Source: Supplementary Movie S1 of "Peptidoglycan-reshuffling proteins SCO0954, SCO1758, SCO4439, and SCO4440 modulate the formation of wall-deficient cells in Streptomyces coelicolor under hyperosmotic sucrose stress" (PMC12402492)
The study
The authors examine several genes of the filamentous bacterium S. coelicolor, using transposon mutants and an overexpressing strain, and ask how they affect cell shape and the cell wall when the bacteria grow in high sucrose.

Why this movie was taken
It follows the live sco1760::Tn5 transposon mutant over time; the other two movies show other strains. Solid cultures on GYM medium with 0.64 M sucrose were grown for 48 h at 30 °C before the recording began. Green is SYTO-9, a DNA stain. Confocal fluorescence, single panel, one image every 13 min, 48 frames. The printed clock reads hours:minutes, from 00:00 to 10:11; 00:00 is the start of imaging, not of the culture. Scale bar 8 µm.

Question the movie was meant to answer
How do the shape, size and arrangement of the DNA-stained structures in this mutant behave over time under high sucrose?

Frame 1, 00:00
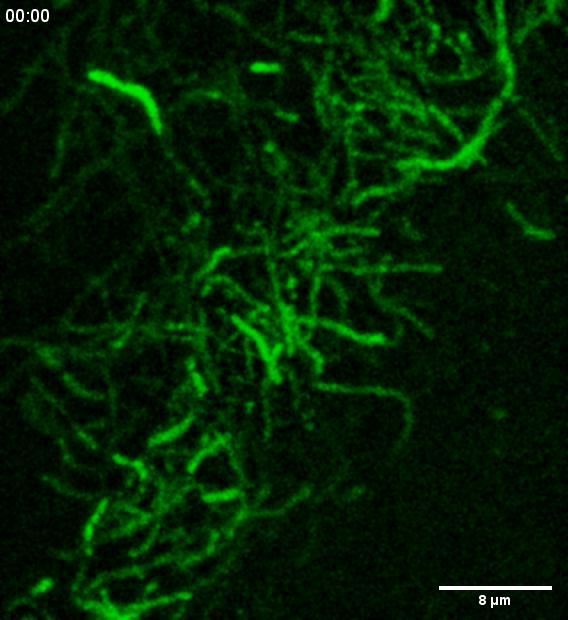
Streptomyces coelicolor grows as a mycelium of branching filaments, and here the sco1760::Tn5 mutant still has that form after 48 h in high sucrose. In Streptomyces generally, DivIVA-based complexes at hyphal tips direct new wall synthesis, new tips arise as side branches, and sparse cross-walls divide the hyphae into compartments holding many chromosomes. Sucrose draws water out and lowers the turgor that the wall normally contains. In some filamentous actinomycetes such stress leads to release of round, wall-deficient cells, but wild-type S. coelicolor made none under the conditions tested [PMC6279842]. The insertion is reported to affect the neighbouring sco1758, which complements it [PMC13238533], so the experiment asks whether this insertion, rather than loss of sco1760 alone, changes how hyphae keep their shape and package their DNA.

At the start, most hyphae are slender, under about 1 µm wide, tangled in dense clumps with some ends reaching into open space. No large spherical cells are evident in this field; the small dots could be DNA clusters, fragments or hyphae cut across by the optical section. SYTO-9 signal is uneven: stretches a few micrometres long, some sharply bounded, outshine fainter neighbours. These are probably compartments with more DNA or easier dye entry, although focus contributes. Because SYTO-9 enters intact and damaged cells alike, brightness alone does not show which are alive or growing.

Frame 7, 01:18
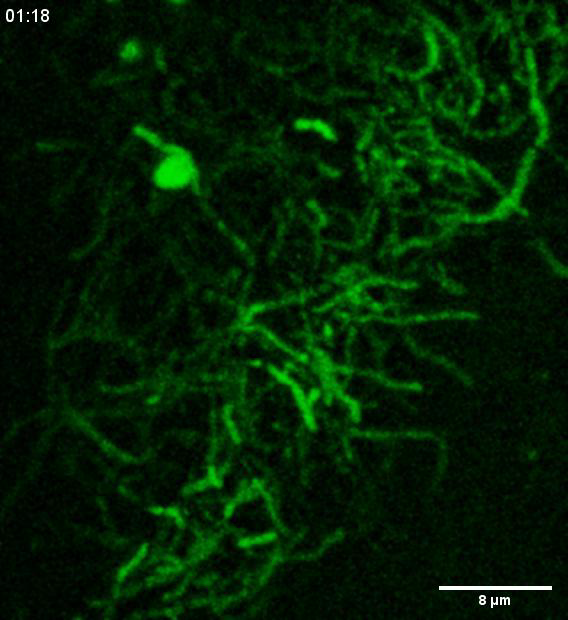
One hyphal segment, already the most intensely SYTO-9-stained, loses its tubular form and balloons out at its bend. It keeps its rod shape through 00:52, shows a bulge at 01:05, and by 01:18 carries a rounded body about 3 µm across beside the hypha. The outer arm remains a narrow, stained tube, so the whole segment did not round up. Probably the wall failed or was locally weakened, letting membrane-bound cytoplasm and DNA push out. The bulge appears larger than the original segment could fill, suggesting water uptake or inflow from connected hypha, though glare exaggerates its size. The stain cannot tell a viable wall-deficient cell from a dying one, nor does one event implicate sco1760.

A second round body begins to appear nearby at the same time. Its place in the mycelium was already in view and empty at 00:52; a faint spot is there at 01:05 and a body about 1 µm across by 01:18. Sideways drift therefore did not bring it in: it is swelling in place or rising into the optical section. Most other hyphae keep their shape, and traceable free ends show no clear extension, but one short, intensely stained segment lengthens from about 2 to 3 µm, through growth or by tilting into the section.

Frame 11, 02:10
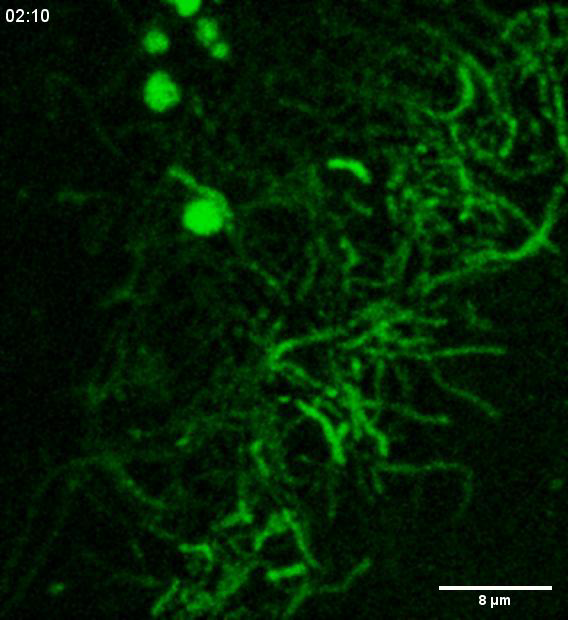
The ballooned cell has stopped expanding quickly and is settling into a sphere. It stays close to 3 µm across and attached to its hypha, while its edge becomes rounder and more distinct, as expected where membrane tension rather than a rigid wall sets the shape. SYTO-9 signal in the attached arm fades gradually, yet a nearby short, intensely stained segment stays strong, so bleaching alone is unlikely. Cytoplasm and DNA are probably still draining into the sphere, though a slight focus shift could contribute.

The second round body widens from about 1 to 2.3 µm between 01:18 and 01:31, then enlarges more slowly, its cross-section rising about a fifth by 02:10. Because its site was in view beforehand, it swelled in place or rose into the optical section; the smooth rise from a faint spot within half an hour, beside a hypha ballooning at the same time, makes swelling plausible. No parent hypha can be traced. Several more spheres enter at the field edge with the drifting mycelium, so their formation was not seen. Rounded cells are thus not unique to one hypha, but most hyphae remain tubular and show no clear tip growth.

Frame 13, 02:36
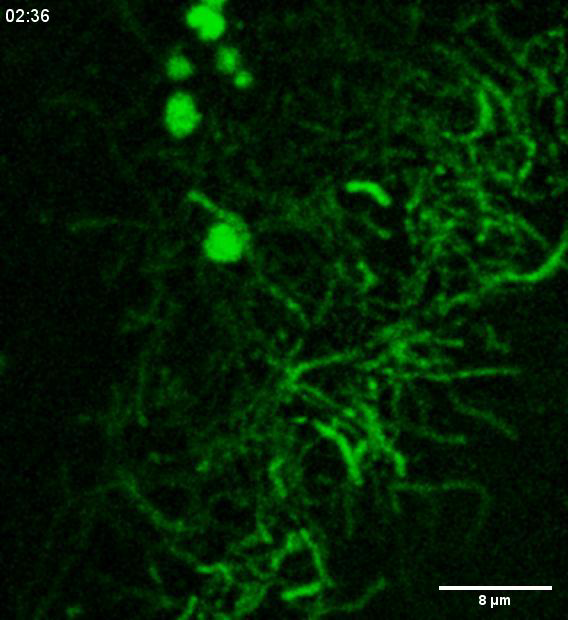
The ballooned cell has reached a holding state: it stays a sphere about 3 µm across, still beside its parent hypha, neither growing measurably nor bursting. That fits a membrane-bound cell near osmotic balance, with the external sucrose probably limiting the water uptake that would otherwise lyse it. Its attached arm remains a stained tube with little further fading, so the drainage I suggested earlier has slowed or stopped, or was partly a focus effect.

The neighbouring sphere becomes angular, then oval, going from roughly 2.5 by 2.9 µm to 2.4 by 3.2 µm. A soft, poorly walled envelope could deform this way, but slight tilt or movement through the optical section could too, and there is no constriction to indicate division. Beyond it, drift reveals a lobed, strongly SYTO-9-stained cluster, either several touching spheres or one irregular cell.

The short, intensely stained segment keeps its rod shape, so strong DNA staining alone does not predict immediate rounding.

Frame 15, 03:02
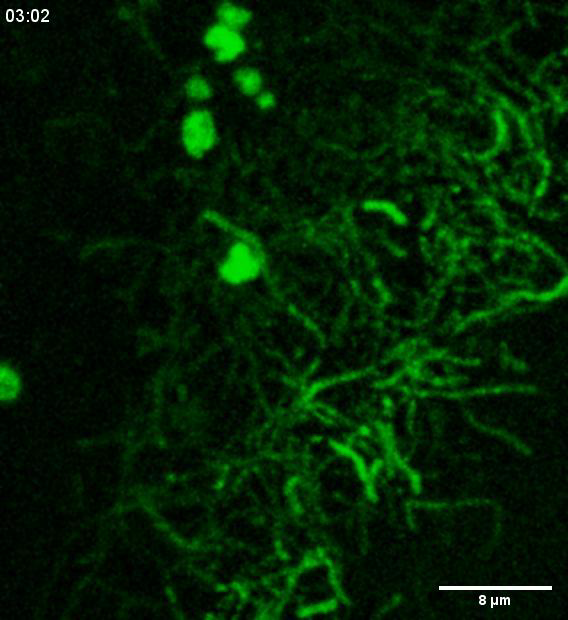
The ballooned cell is leaving its round state and becoming lobed, so the osmotic balance I described as a holding state did not fix its shape. Its SYTO-9-stained body is blunt and triangular by 02:49. By 03:02 it has rounded corners and a lobe pointing toward the parent hypha, yet it still spans about 3 µm, so this is reshaping more than growth. Excess membrane around a poorly walled cell could produce such lobes, as in the irregular proliferation of L-forms in other bacteria. However, SYTO-9 marks DNA rather than membrane, so regrouped chromosomes or a changed optical section could look similar, and no daughter cell separates.

The parent hypha now appears as a tube running past the body, suggesting a side outgrowth from a largely intact wall. The oval neighbour lengthens slightly more, to about 3.5 µm, and tapers at one end without constricting. Drift brings in another sphere, unevenly stained; the short, intensely stained rod keeps its shape.

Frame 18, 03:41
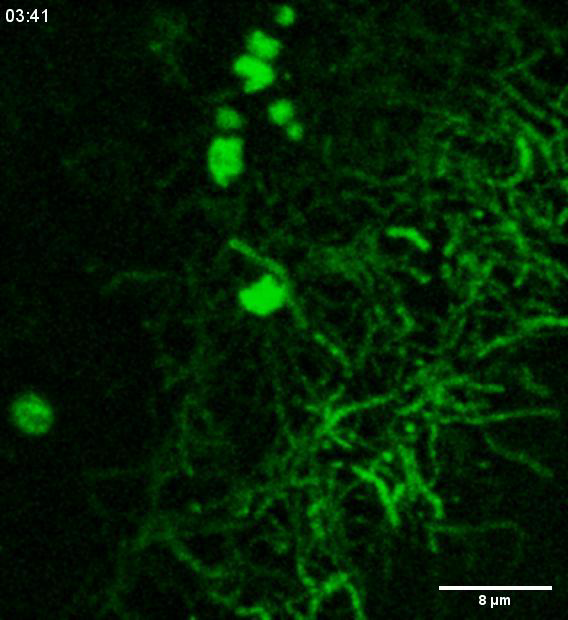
The poorly walled cells are still changing shape slowly, without dividing or bursting. The ballooned cell broadens step by step from about 3.1 to 3.4 µm while keeping its height near 3 µm, and its blunt lobe still faces the parent hypha. Because this form persists and develops over several time points, a momentary shift of the optical section is a less likely explanation, although slow tilt remains possible. Neighbouring cells also become less rounded: the oval one turns blocky, with a tapered end, and the notch in the lobed cluster deepens. Membrane growing faster than volume, or patchy wall regrowth, could produce such shapes; a DNA stain cannot separate these.

A sphere now fully in view stays round, about 3 µm across, with dimmer, mottled SYTO-9 signal, perhaps unevenly distributed chromosomes. Rounded cells therefore do not all deform together, arguing against a uniform osmotic change. The small touching pair does not separate, and the hyphae and stained rod remain tubular without clear tip growth.

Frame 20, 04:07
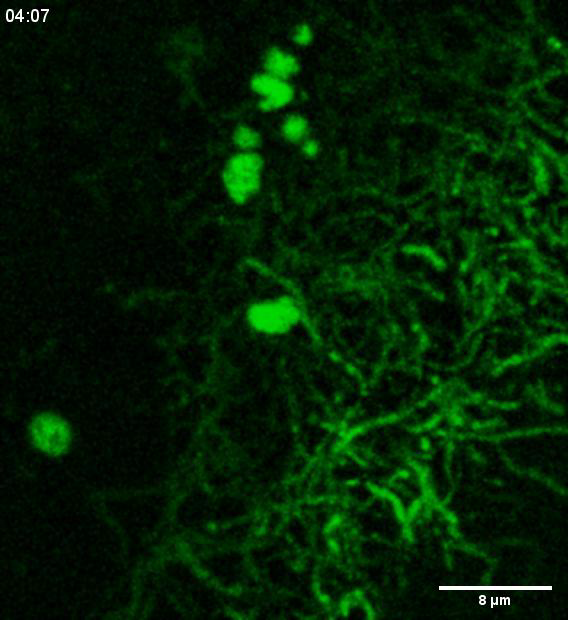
The ballooned cell is now elongating rather than swelling: its SYTO-9-stained body lengthens from about 3.4 to 3.7 µm while its other axis shrinks from about 2.9 to 2.6 µm, mostly by 04:07. Its cross-section therefore changes little, which fits redistribution of existing cytoplasm within a deformable envelope better than renewed water uptake. Slow tilting could look similar, and there is no waist to suggest division.

The arm of the parent hypha dims and looks thinner, while the part running past the body remains visible. Residual DNA or cytoplasm may be leaving the arm, but it could also be slipping out of the optical section.

The oval neighbour enlarges slightly, to about 2.8 by 3.7 µm, and its stain becomes mottled, as in the isolated sphere, which stays round. The darker patches could be gaps between chromosomes or internal vesicles, known from some wall-deficient bacteria; only a membrane dye would tell. The notched cluster and touching pair still do not separate, and the stained rod remains tubular.

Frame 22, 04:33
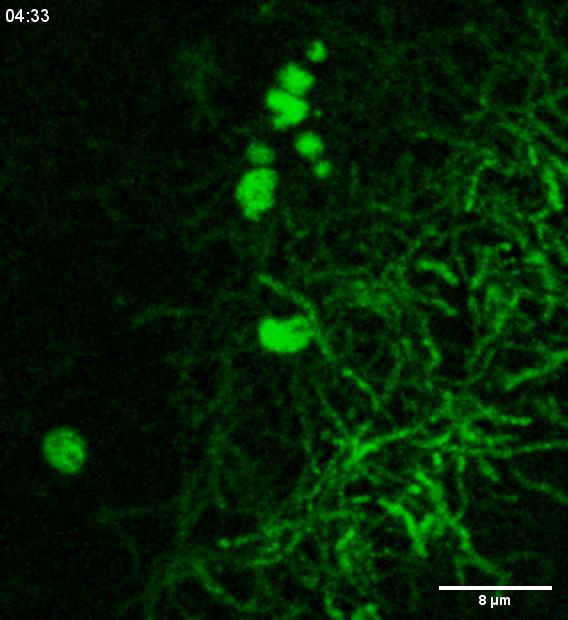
The ballooned cell is now indenting rather than elongating further. Its SYTO-9-stained body stays near 3.8 by 2.6 µm, but by 04:33 the lobe beside the parent hypha is set off by a notch and a dimmer patch. A deformable envelope could be folding there, or a DNA-poor space such as a vesicle could be opening beneath it. The notch does not cross the cell, so this is not division.

The oval neighbour keeps its length, but its tapered end narrows into a knob under 1 µm wide. This could be an early membrane protrusion, though it remains joined. The small sphere touching the oval cell dims slightly while its neighbours stay strongly stained, so it is losing stainable DNA or leaving the optical section.

The parent arm is faintest at 04:20 and only begins to recover by 04:33. The short stained rod stays tubular but has lost about a quarter of its peak signal, while a fine mesh of hyphae around it becomes clearer. The optical plane is therefore probably creeping to a different depth, which would explain much of the arm's dimming without DNA draining away. The isolated sphere stays round and mottled and is slowly widening.

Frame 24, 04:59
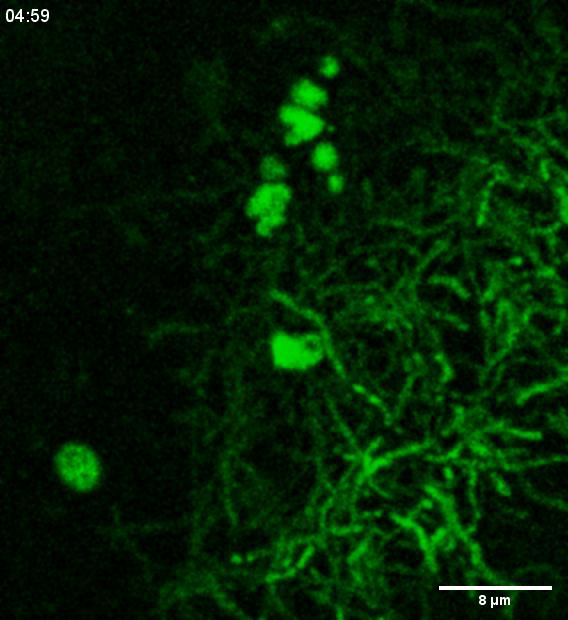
The ballooned cell is now enclosing a DNA-poor space rather than simply indenting. The notch and dim patch beside the parent hypha become a dark, rounded pocket about 1 µm across, partly ringed at 04:46 and almost completely rimmed by SYTO-9 signal at 04:59, with a faint stained spot inside. The body stays near 3.7 by 2.7 µm, so cell contents are rearranging without much net swelling. An envelope fold may be closing around external medium, or an internal vesicle may be pushing DNA aside; both occur in L-forms of Listeria [PMC5123018]. A ring in one optical section could still be a curved lobe, open above or below.

The oval neighbour becomes more lobed: clefts set off its knob, which has broadened to about 1 µm but remains joined, so this is not yet budding. Its small partner stays dim. The isolated sphere remains mottled and unlobed but is growing: its cross-section has risen by about two-fifths since 03:28. The short stained rod is fading in place, to well below its peak by 04:59, either losing DNA or slipping out of the section.

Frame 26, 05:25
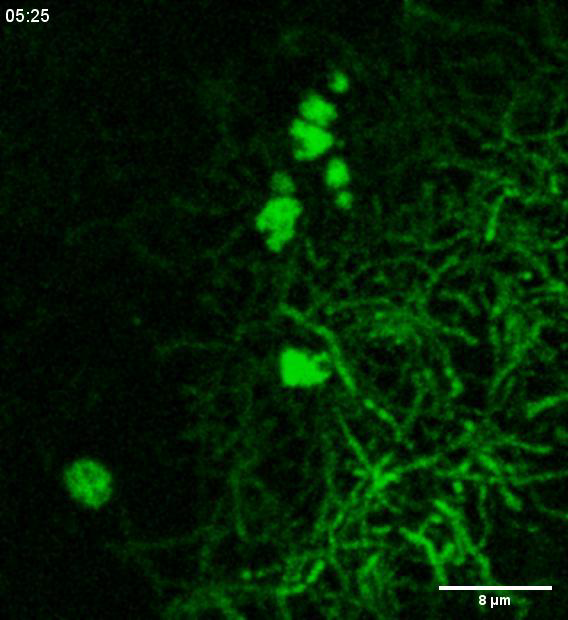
The ballooned cell's DNA-poor pocket does not stay enclosed. Its SYTO-9 rim still looks nearly complete at 05:12, with the faint inner spot gone, but by 05:25 the side facing the parent hypha has broken, leaving two blunt lobes around a gap. The cell stays about 3.6 by 2.7 µm, so neither bursting nor swelling accompanies this. A folded lobe opening onto the medium now seems likelier than the sealed vesicle I considered, although DNA shifting along an unseen membrane, or a slight tilt, could break the ring too.

Other rounded cells also keep rearranging. The oval neighbour becomes more jagged while its knob stays joined, and the larger cell of the touching pair, brighter and larger than an hour earlier, turns from round to tapered. The isolated sphere stays round and keeps widening; its dark patches change from frame to frame, suggesting mobile DNA or a shifting optical section.

Near that sphere, a thin side branch now projects from a crossing of faint hyphae where none showed at 04:20. It is about 2 µm long at 04:59 and nearly 3 µm by 05:12, pointing toward the sphere. This is the first sign of hyphal outgrowth, though a filament tilting into the plane could look the same. The short stained rod has faded almost to the level of the surrounding mesh.

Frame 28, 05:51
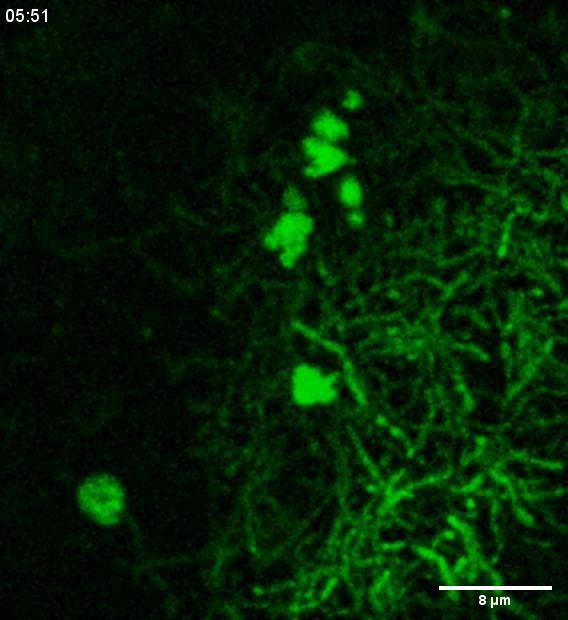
The ballooned cell is now drawing in its lobes. By 05:38 the lobe on one side of the gap has largely retracted, leaving a spur on the other, and by 05:51 only short points remain. The body shortens from about 3.7 to 3.2 µm while its other axis stays near 3 µm, and a dark gap separates it from the parent hypha in this plane. The open fold therefore probably shallowed, though DNA withdrawing from intact lobes or slight tilt could look similar. Any remaining connection may lie outside the section.

Reshaping is not synchronized. The oval neighbour's side lobe stands out more while its knob stays joined, and the notched cluster's cleft sharpens again, so its earlier shallowing was not lasting. The tapered cell of the touching pair becomes oval again, without releasing its partner.

The thin side branch near the isolated sphere goes on lengthening and meets the sphere's edge by 05:51, about 4 µm from its base; it has gained roughly 2 µm in under an hour. That steady approach suits slow tip growth of a walled hypha, though gradual tilt into the section is possible. The sphere stays round and continues to widen, and its stain evens out and then becomes patchy again. Other hyphae remain tubular.

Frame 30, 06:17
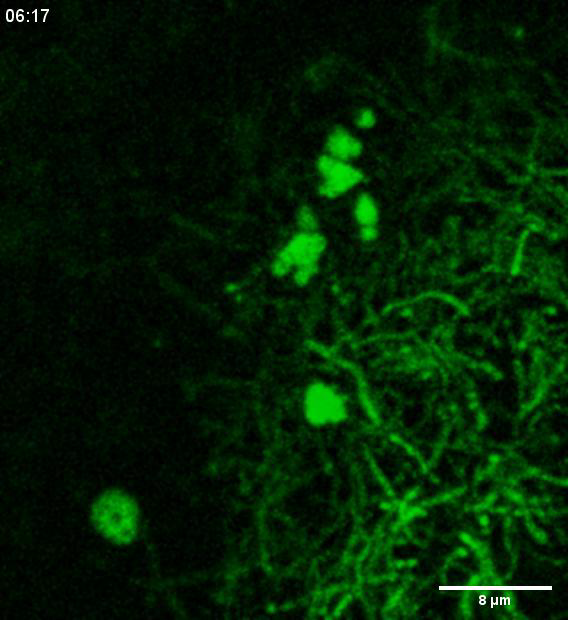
The ballooned cell has finished drawing in its lobes and is compact again. The remaining points merge into one blunt corner by 06:04, and by 06:17 the SYTO-9-stained body is about 3.0 by 3.1 µm, near its size before it elongated. Lobing was therefore reversible, which suits a deformable envelope better than a shape locked in by new wall; the DNA could also have regrouped inside an unchanged membrane.

The oval neighbour does the opposite: the cleft between its side lobe and knob deepens, leaving two blunt projections, both still joined. In the touching pair, the small cell brightens a little and stays in contact. The notched cluster's cleft partly fills in once more.

The isolated sphere now shows a dark central spot with smaller ones around it, probably vesicles or gaps between chromosomes. It has also become clearly larger, its cross-section about 1.6 times that at 03:28, so it is probably growing or taking up water, unless the section is approaching its widest plane. The side branch that reached it stays against its edge; because the branch extended from the mycelium to the sphere, it is not a stalk from which the sphere was seen to arise. Hyphae stay tubular; one arc brightens, perhaps through focus.

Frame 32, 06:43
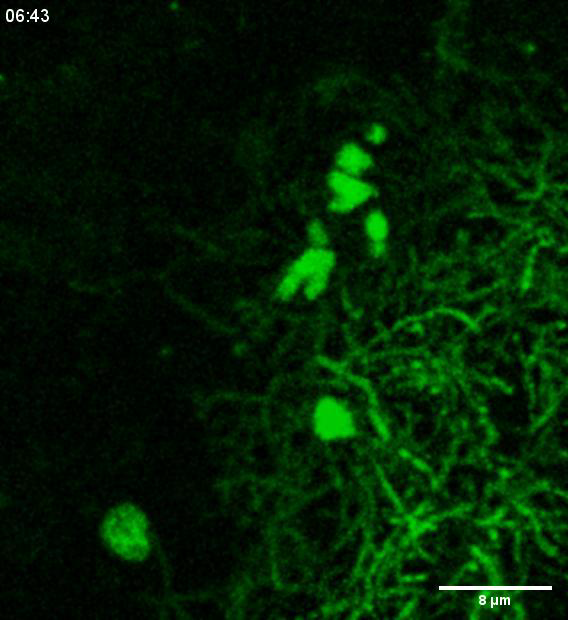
The oval neighbour is now extending its two blunt projections into arms. By 06:30 the cleft between them is a clear V, and by 06:43 each arm is a smooth finger about 1 µm wide, the longer reaching roughly 2 µm; the whole stained body lengthens from about 4.7 to 5.5 µm. SYTO-9 signal fills both arms evenly, so DNA is moving into them. Both stay joined, which suits branching outgrowth better than budding. Excess membrane in a poorly walled cell could extend this way, and so could renewed wall-guided tip growth; the stain cannot distinguish them.

The ballooned cell stays compact, near 2.9 by 3.2 µm, with one blunt corner. The notched cluster's lower part sharpens into a wedge, while the touching pair's small cell dims again, as it has before. The isolated sphere loses its dark central spot by 06:30, so that was no stable vacuole in this plane, and its outline later flattens or dents beside the nearby filament. Hyphae remain tubular.

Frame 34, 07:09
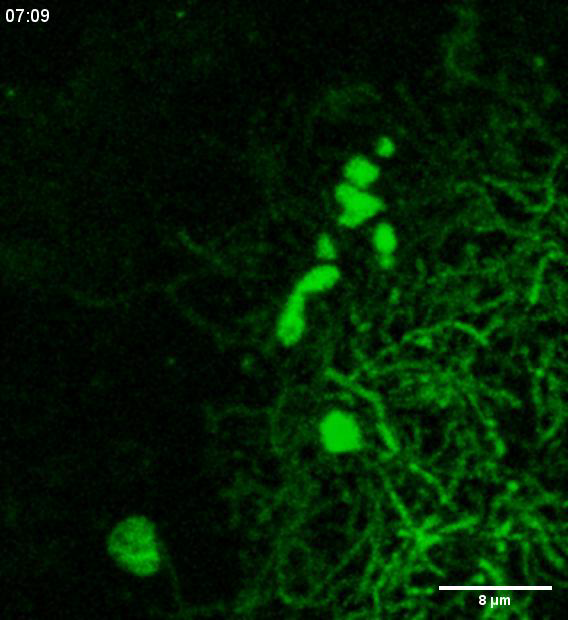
The oval neighbour abruptly changes from a two-armed cell into a single bent dumbbell. Both arms are still present at 06:56; by 07:09 one has disappeared, while the other ends farther out in a rounded head nearly 2 µm wide, joined through a waist of about 1 µm. The body now spans roughly 6.6 µm. DNA and cytoplasm have probably shifted from the base and lost arm into the longer one, since the base narrows as the head widens. This weakens my earlier suggestion of wall-guided tip growth, which would not readily withdraw one arm and swell the other, and favours a deformable envelope, although the lost arm could have left the optical section. SYTO-9 signal still crosses the waist, so division is possible next but not shown.

As the base narrows, a dark gap opens between it and its small partner, which is no longer dim: the partner has brightened since 06:04 to about its earlier level, so its long dimming was not lasting DNA loss. The notched cluster becomes more sharply lobed; the ballooned cell stays compact, and the isolated sphere remains dented and mottled. Hyphae stay tubular.

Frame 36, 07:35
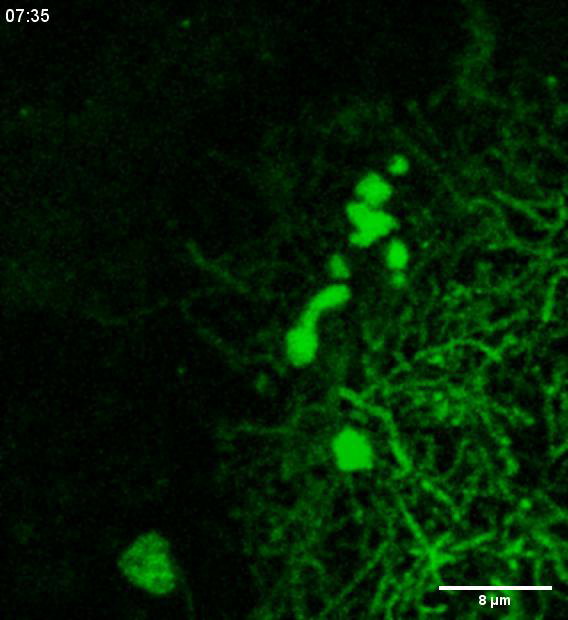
The dumbbell cell is still moving its contents into the far end, now without getting longer. Its head widens from about 1.9 to 2.3 µm by 07:35 while the base thins into a curved stalk and the whole body stays near 6.6 µm. With little overall lengthening, transfer of cytoplasm and DNA along one continuous cell fits better than growth. The small dark spot in the head fills in by 07:35, perhaps as DNA enters, although a focus shift could also do this. The waist stays near 1 µm and SYTO-9-stained throughout, so the cell has not divided. The lost arm has not returned, which makes real retraction likelier than a brief slip out of the section.

The isolated sphere is no longer an exception: its outline goes from rounded and dented to nearly triangular, flattened along the hyphal branch that touches it, so its envelope probably deforms too. Its cross-section is now nearly twice that at 03:28, so unlike the ballooned cell, whose section has barely changed, it has been enlarging all along. The notched cluster's clefts deepen, giving blunter, more separate lobes that remain joined. The ballooned cell stays compact and angular, and the hyphae stay tubular.

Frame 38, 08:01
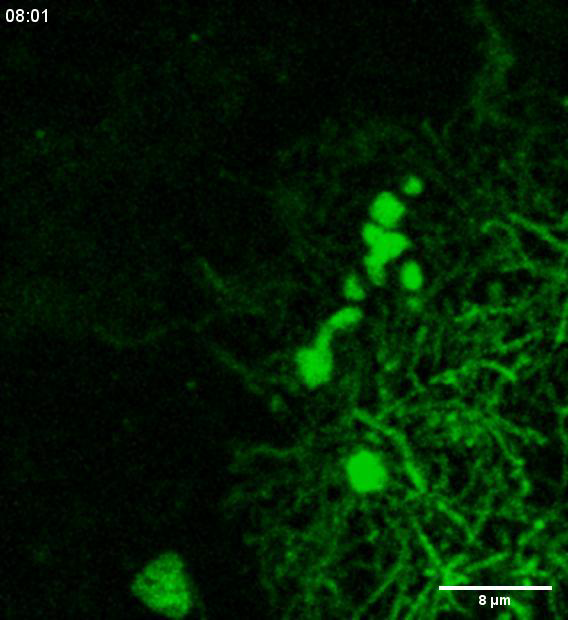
The cell cluster is now reorganising most, extending a new protrusion. Its lower lobe swings from pointing sideways to pointing away from the main body at 07:48, and by 08:01 it reaches out as a blunt finger about 1 µm wide, with weaker SYTO-9 signal near its tip. DNA is probably lagging behind an advancing protrusion, although the tip could also be leaving the optical section. On its opposite side, the line of contact with the upper body dims at 07:48 and 08:01, but a similar line was visible at 04:59 and 06:30 and had closed in between. These are therefore probably two cells whose contact varies, not one cell dividing now.

The dumbbell's head widens again, from about 2.2 to 2.6 µm, and becomes angular, while the whole cell does not lengthen. Continued transfer from the stalk would explain this. The neck looks beaded at 07:48; by 08:01 it is smooth but its signal has fallen to about three-fifths of that at either end. It is thinning or emptying, not recovering, though it is still continuous.

The ballooned cell rounds slightly, the isolated cell stays roughly triangular and enlarges further, and the hyphae stay tubular.

